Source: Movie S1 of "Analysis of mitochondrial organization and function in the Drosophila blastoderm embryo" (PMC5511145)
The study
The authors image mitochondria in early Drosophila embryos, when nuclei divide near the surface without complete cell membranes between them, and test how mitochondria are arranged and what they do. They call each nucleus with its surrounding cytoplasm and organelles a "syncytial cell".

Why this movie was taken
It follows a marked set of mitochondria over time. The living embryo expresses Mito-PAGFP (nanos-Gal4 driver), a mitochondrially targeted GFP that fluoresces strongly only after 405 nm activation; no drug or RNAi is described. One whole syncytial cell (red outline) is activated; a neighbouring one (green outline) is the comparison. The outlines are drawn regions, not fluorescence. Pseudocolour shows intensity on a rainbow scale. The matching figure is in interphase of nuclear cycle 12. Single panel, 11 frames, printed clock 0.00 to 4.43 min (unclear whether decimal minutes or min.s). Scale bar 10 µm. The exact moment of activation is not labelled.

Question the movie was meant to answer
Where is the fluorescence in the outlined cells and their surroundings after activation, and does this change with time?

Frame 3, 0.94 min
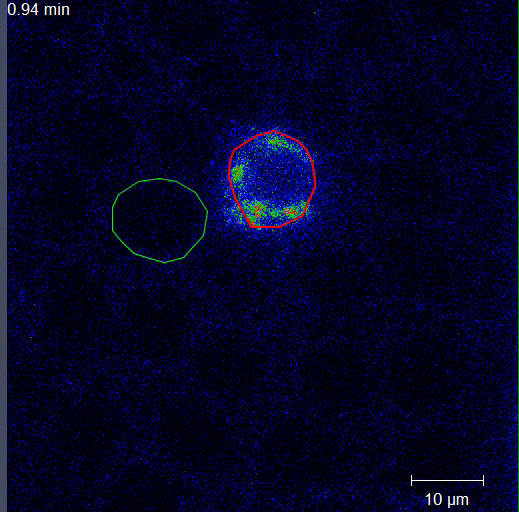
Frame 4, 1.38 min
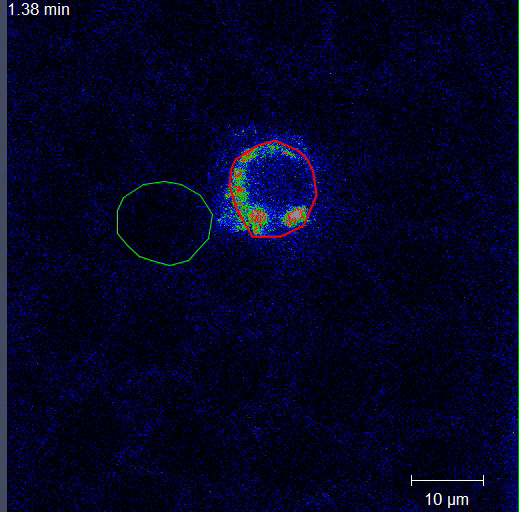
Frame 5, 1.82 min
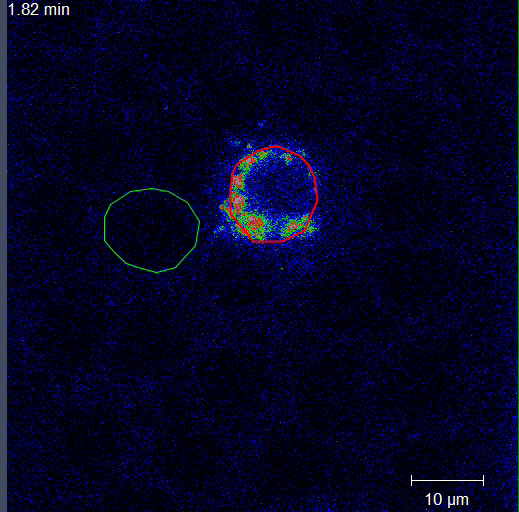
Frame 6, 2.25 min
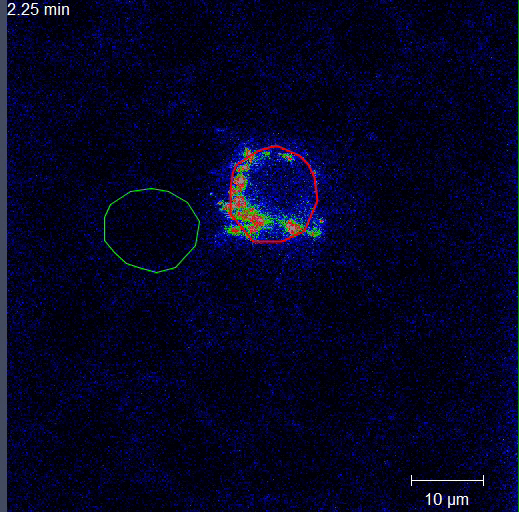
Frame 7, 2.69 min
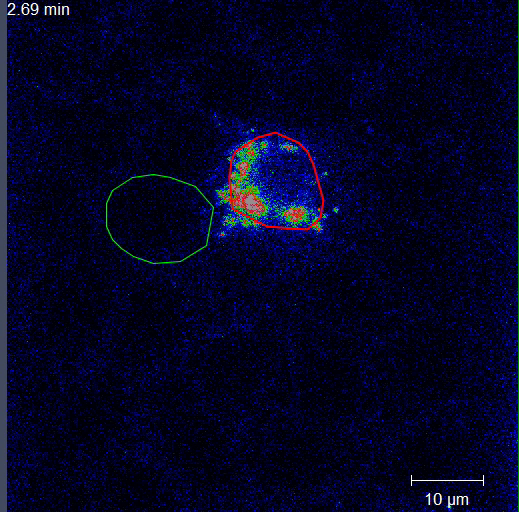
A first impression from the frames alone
Activated Mito-PAGFP signal keeps rising long after the pulse. Seen: the lit mitochondria brighten and the saturated part of the scale grows, from almost none at 0.94 min to a large mass from 2.69 min on. My earlier display-based estimate was a rise of about 1.8 times by 4.43 min. Known: activation of existing PAGFP should be followed by a flat or slowly bleaching total. Movement within one plane cannot add signal. Inference: lit mitochondria may be rising along the apical-basal axis into the plane, perhaps by transport toward the centrosomes above the nucleus. Slow focal drift, or slow activation of residual reporter by the imaging laser, could produce the same rise. Unactivated regions do not visibly brighten, which argues against strong activation by the imaging light, although partly lit organelles could differ. Vertical movement matters because a single plane could hide the main route of mitochondrial transport.

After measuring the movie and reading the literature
Lit mitochondria brighten in one optical slice
In one fly embryo, mitochondria lit by a laser grew about 1.4 to 1.7 times brighter in a single optical slice over 3.5 minutes, perhaps because they moved into the slice as division began, but the cause was not tested and the paper's average over three embryos stays flat.

The tests that would settle the cause, a depth-summed z-stack with a focus reference and imaging at several laser powers, cannot be run on these files. What follows concerns one activated cell in one slice.

The brightening is real. In that cell (1 of 1 in Movie S1) the total rises to 1.42-1.66 times its first value by 4.43 min under three conversions of the colour scale, and 1.44-1.70 with a second mask. Unlit background stays flat. The other movie with this reporter, S2, does not repeat a steady rise: it dims, swings up 1.47 times and dims again while its nucleus divides.

The rise is patchy. Quadrants end at 1.33 to 1.87 times their start, and one first falls to 0.74. Separate bright bodies go from 10 to 27. This suits organelles entering or being rearranged through the slice better than one brightness factor. The haze gives a mixed answer: with a fixed mask it drops to 0.70 after one interval but is back to 1.17 at the end. The early fall suits refocusing, or loose activated protein spreading away; the later return does not support simple redistribution.

The largest steps come near 2.69-3.13 min. Unlit nuclei, seen as shadows, also lengthen: 8 of 11 do so between frames 4-6 and 9-11, while 3 do not. The late mean, 1.35, lies above the 1.26 that 95% of noisy round shadows stay below. I infer that the embryo is entering division, though the legend says interphase. The paper counts more apical mitochondria in metaphase to telophase and suggests trafficking from below, but states that apical transport was not tested.

Focus drift remains a serious rival. From Fig. 1I a 1.5-fold gain would need roughly 3 micrometres, and my nuclear gauge is too noisy to exclude it. Photochemistry is less likely but also not excluded.

The paper does not report the rise. Its plot of three embryos peaks at once and then stays near 0.85-0.92, and the text places the maximum within 30 s. The illustrating movie departs from that plot: its outlined mean is 1.35-1.65 times the start at 4.00 min. The paper's main conclusion, no signal gain in the neighbour, is unaffected.

Verdict: a real but single-cell rise; movement into the slice about 50%, drift about 28%, photochemistry about 17%, display artefact under 5%. It is mainly a caution against reading one-slice intensity as amount.

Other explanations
1. Slow focal drift or settling (about 28%). For: frame 3 looks softer than frames 4-6; density rises with depth above about 13 um in NC12 (Fig. 1I). Against: by my reading of that curve a 1.5x gain needs roughly 3 um, more than the 1-2 um I first wrote; background shadow rim is stable at 0.029-0.031. But shadow radius scatters 3.2-5.0 um with no trend, so the gauge is too weak to exclude it.
2. Photochemistry: further activation of partly lit protein by 488 nm, or recovery from a dark state after 405 nm (about 17%). For: the rise starts at once; late haze rises too (1.17); Fig. 2H rises to about 1.2. The early haze fall does not exclude it, since unbound activated protein could spread away while mitochondria brighten. Against: S2 first dims; quadrants differ and one falls; Fig. 2F does not rise. Flat unlit neighbours do not test partly lit organelles.
3. Display, overlay or colour-scale artefact (under 5%): against, flat background and agreement of three spacings and two masks.
4. Import of mitochondria from neighbours: not a source, they were unlit.

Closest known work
PMC5511145 (source, opened) is nearest. Same: more apical mitochondria in mitosis and proposed vertical trafficking. Differs: puncta counts in always-bright Mito-GFP; its activated-cell plot is flat. Left as new: only that one activated cell brightens in one slice, unlike the plotted mean.
PMC4331435 (opened): ER gathers round nuclei and spindle poles from prophase to metaphase in the same embryos. Differs: ER, no activation.
PMC4169462 (opened, but only a reference-list passage was returned; abstract): GFP photoswitching distorts bleaching experiments. Differs: not PAGFP, not mitochondria.
Eight of ten searches used; no other paper on activated mitochondria in the fly syncytium appeared among the results.

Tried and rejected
My first claim that haze falls while bodies rise, so light is only redistributed: narrowed to the early frames, since fixed-mask haze returns to 1.17. My first claim that 1-2 um of drift is enough: corrected to roughly 3 um from Fig. 1I. Threshold segmentation of nuclear shadows and fine/coarse sharpness (0.065 to 0.045-0.059): noisy or brightness-dependent. Shadow radius as focus gauge: too noisy. S4 as control: bleaching and focus mixed. S2 jumps at frames 21-23 and 43-47: drawn outlines.

